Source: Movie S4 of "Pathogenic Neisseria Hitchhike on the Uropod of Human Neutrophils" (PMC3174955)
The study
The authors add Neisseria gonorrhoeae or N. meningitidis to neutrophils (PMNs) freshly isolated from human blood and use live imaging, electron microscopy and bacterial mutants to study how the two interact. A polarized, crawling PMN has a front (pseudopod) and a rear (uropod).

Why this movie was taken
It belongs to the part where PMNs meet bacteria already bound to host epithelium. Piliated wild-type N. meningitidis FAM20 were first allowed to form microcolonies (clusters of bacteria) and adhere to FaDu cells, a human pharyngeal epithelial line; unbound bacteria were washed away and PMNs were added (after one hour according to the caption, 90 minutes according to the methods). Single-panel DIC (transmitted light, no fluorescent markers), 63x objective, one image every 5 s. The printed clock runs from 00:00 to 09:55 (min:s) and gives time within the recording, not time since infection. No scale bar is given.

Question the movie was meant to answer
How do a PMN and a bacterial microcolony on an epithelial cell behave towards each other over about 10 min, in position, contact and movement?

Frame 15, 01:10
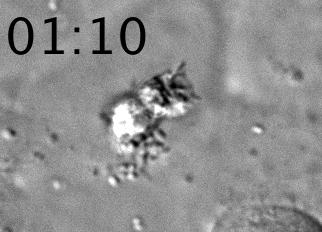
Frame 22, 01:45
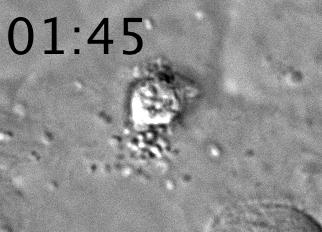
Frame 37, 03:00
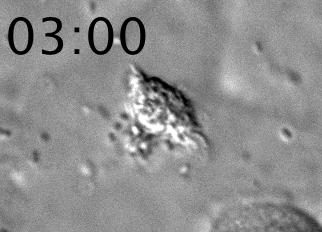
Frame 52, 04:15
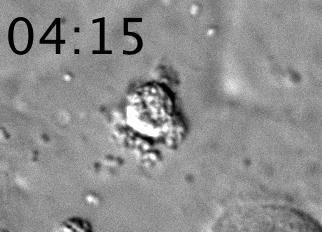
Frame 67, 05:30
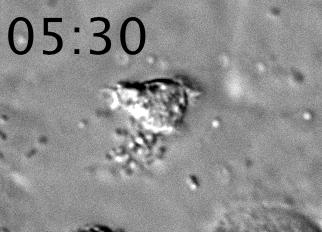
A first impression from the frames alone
The neutrophil keeps building fronts away from the bacteria it touches, leaving the prey at its rear. Seen: most large pseudopods (01:10, 03:20, 04:30, 07:55, 08:30, 09:20) point away from or across the colony, and the cocci lie against the trailing side. Established: neutrophils normally orient toward bacterial products and form phagocytic cups at contact sites. A front opposite the prey is therefore unexpected. Inference: bound cocci may be swept by cortical flow to the rear and held there, or clustered pilus contacts may locally promote contractility and specify a uropod, suppressing a cup. Saturating attractant on the near side could also make the gradient unreadable.

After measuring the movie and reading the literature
Tethered neutrophil pushes out mostly away from bacteria
One neutrophil stuck to a cluster of meningococci pushed out short-lived fronts sideways as often as directly away from the cluster (12 and 12 of 30) and went nowhere, an event the authors already report and draw as a cell trapped by its rear.

The test that would have made this finding new came out negative, and the tests of its mechanism cannot be run here. If contact with bacteria set a neutrophil's rear, fronts should cluster opposite the contact. In this one cell they do not: of 30 marked protrusion episodes, 12 were lateral, 12 were on the far third, and 6 were within 60 degrees of the colony. Masking the colony wedge at any of four widths leaves a distribution that a uniform null fits (p = 0.21 to 0.71). An automated count of newly covered area also peaks at the flank, though it is blind on the colony side.

What survives is a mild bias: 20 of 30 episodes point to the half away from the colony. The deficit toward the colony is weak (p = 0.08) and depends on whether four bright lobes that spread over the cocci count as fronts. Cocci also look like the cell and may hide thin lamellae. The marking was unblinded and the episodes are not independent. The measure can detect a real rear: in S1 a freely crawling cell with a cluster behind it had 11 of 14 marked fronts beyond 120 degrees.

The cell is certainly held. Its centroid proxy ends within a pixel of where it began while fronts come and go, and drift is small. The simplest reading is a tether: the colony grips both the epithelial cell and the neutrophil, and the cell's motor tries other directions. Sister movies fit this, one followed cell each. In S6 the neutrophil arrives front-first, passes along the colony, then leads away; in S5 the colony trails; in S1 clusters end at the rear. The early front-to-colony contact in S6 and S1 argues against any general avoidance of bacteria. Whether the gripped side in S4 is a true uropod, and what causes the bias, is untested: no actin, Rac, RhoA or myosin was imaged.

The source paper already reports the event. Figure 8A is this recording with the front marked on the side away from the colony; the text says that PMNs touch with the pseudopod, end up bound by the uropod and are trapped; Figures 1, 2 and 9 show transport, rear attachment and the model. What first looked unexpected is the paper's thesis. Left over are an angular count and a note that the trapped cell swings sideways and sometimes over its bacteria, from a single cell. Low interest.

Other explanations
1. Rearward transport of pilus-bound cocci (the first reader's first mechanism) explains how the colony got there. For: S1; the paper compares it with protein-coated beads. Against: S4 starts after contact, so it is not seen here. About 60% as a contributor; compatible with the best explanation.
2. Contact instructs a contractile rear. Needed tests: RhoA, myosin, Rac or actin at the contact, and pilus-coated beads on a chosen side; none can be run here. The available test, a peak opposite the contact, came out negative. For: in S1 the front turns away after touching a second cluster (frames 34-38, one event, but a first cluster was already at the rear); CD46 collects beneath bacteria (source text; image not opened); force on pilus beads recruits actin and ezrin in epithelial cells. About 10%.
3. Detection and geometry: cocci hide thin near-side lamellae and block spreading; cell and colony textures could not be separated. About 50% as a contributor, 15% as the whole of the bias.
4. Saturating or unreadable attractant gradient: untestable here; in S6 the PMN approaches a colony front-first. About 5%.
5. An attractant source elsewhere: fronts point both left and right, which argues against it. Under 5%.

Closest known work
PMC3174955 (source, opened): nearest; same recording, same reading. What remains beyond it is an angular count and the near-side excursions in one cell.
PMC3038865 (opened in passages): force on pilus-coated beads recruits actin and ezrin; epithelial cells, not neutrophil polarity.
PMC9630475 (opened in passages): H. pylori-infected neutrophils orient and extend leading edges but fail to retract the uropod; a held rear through altered contractility, not a tether.
PMC3808352 (search opening only): filamin-A loss, failed uropod retraction with normal pseudopods.
PMC2965768 (search opening only): T-cell contacts made by HIV-1 Gag-bearing uropods.
The source's refs 48-49 on bead transport were not read.

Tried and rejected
Automatic separation of PMN and colony failed, their textures being equally strong, so angles were hand-marked. The automated new-area count cannot test the near side. The second neutrophil was rejected as a control because it is cut off by the lower edge. Drift and repeated frames do not explain the pattern. Wedge width, marking error, and counting or omitting near-side lobes were varied: the last changes the near-side result from p = 0.08 to 0.003, so it is not robust. Seven searches, limited to titles and abstracts, returned no paper whose listing described protrusion angles around a bacterial tether.

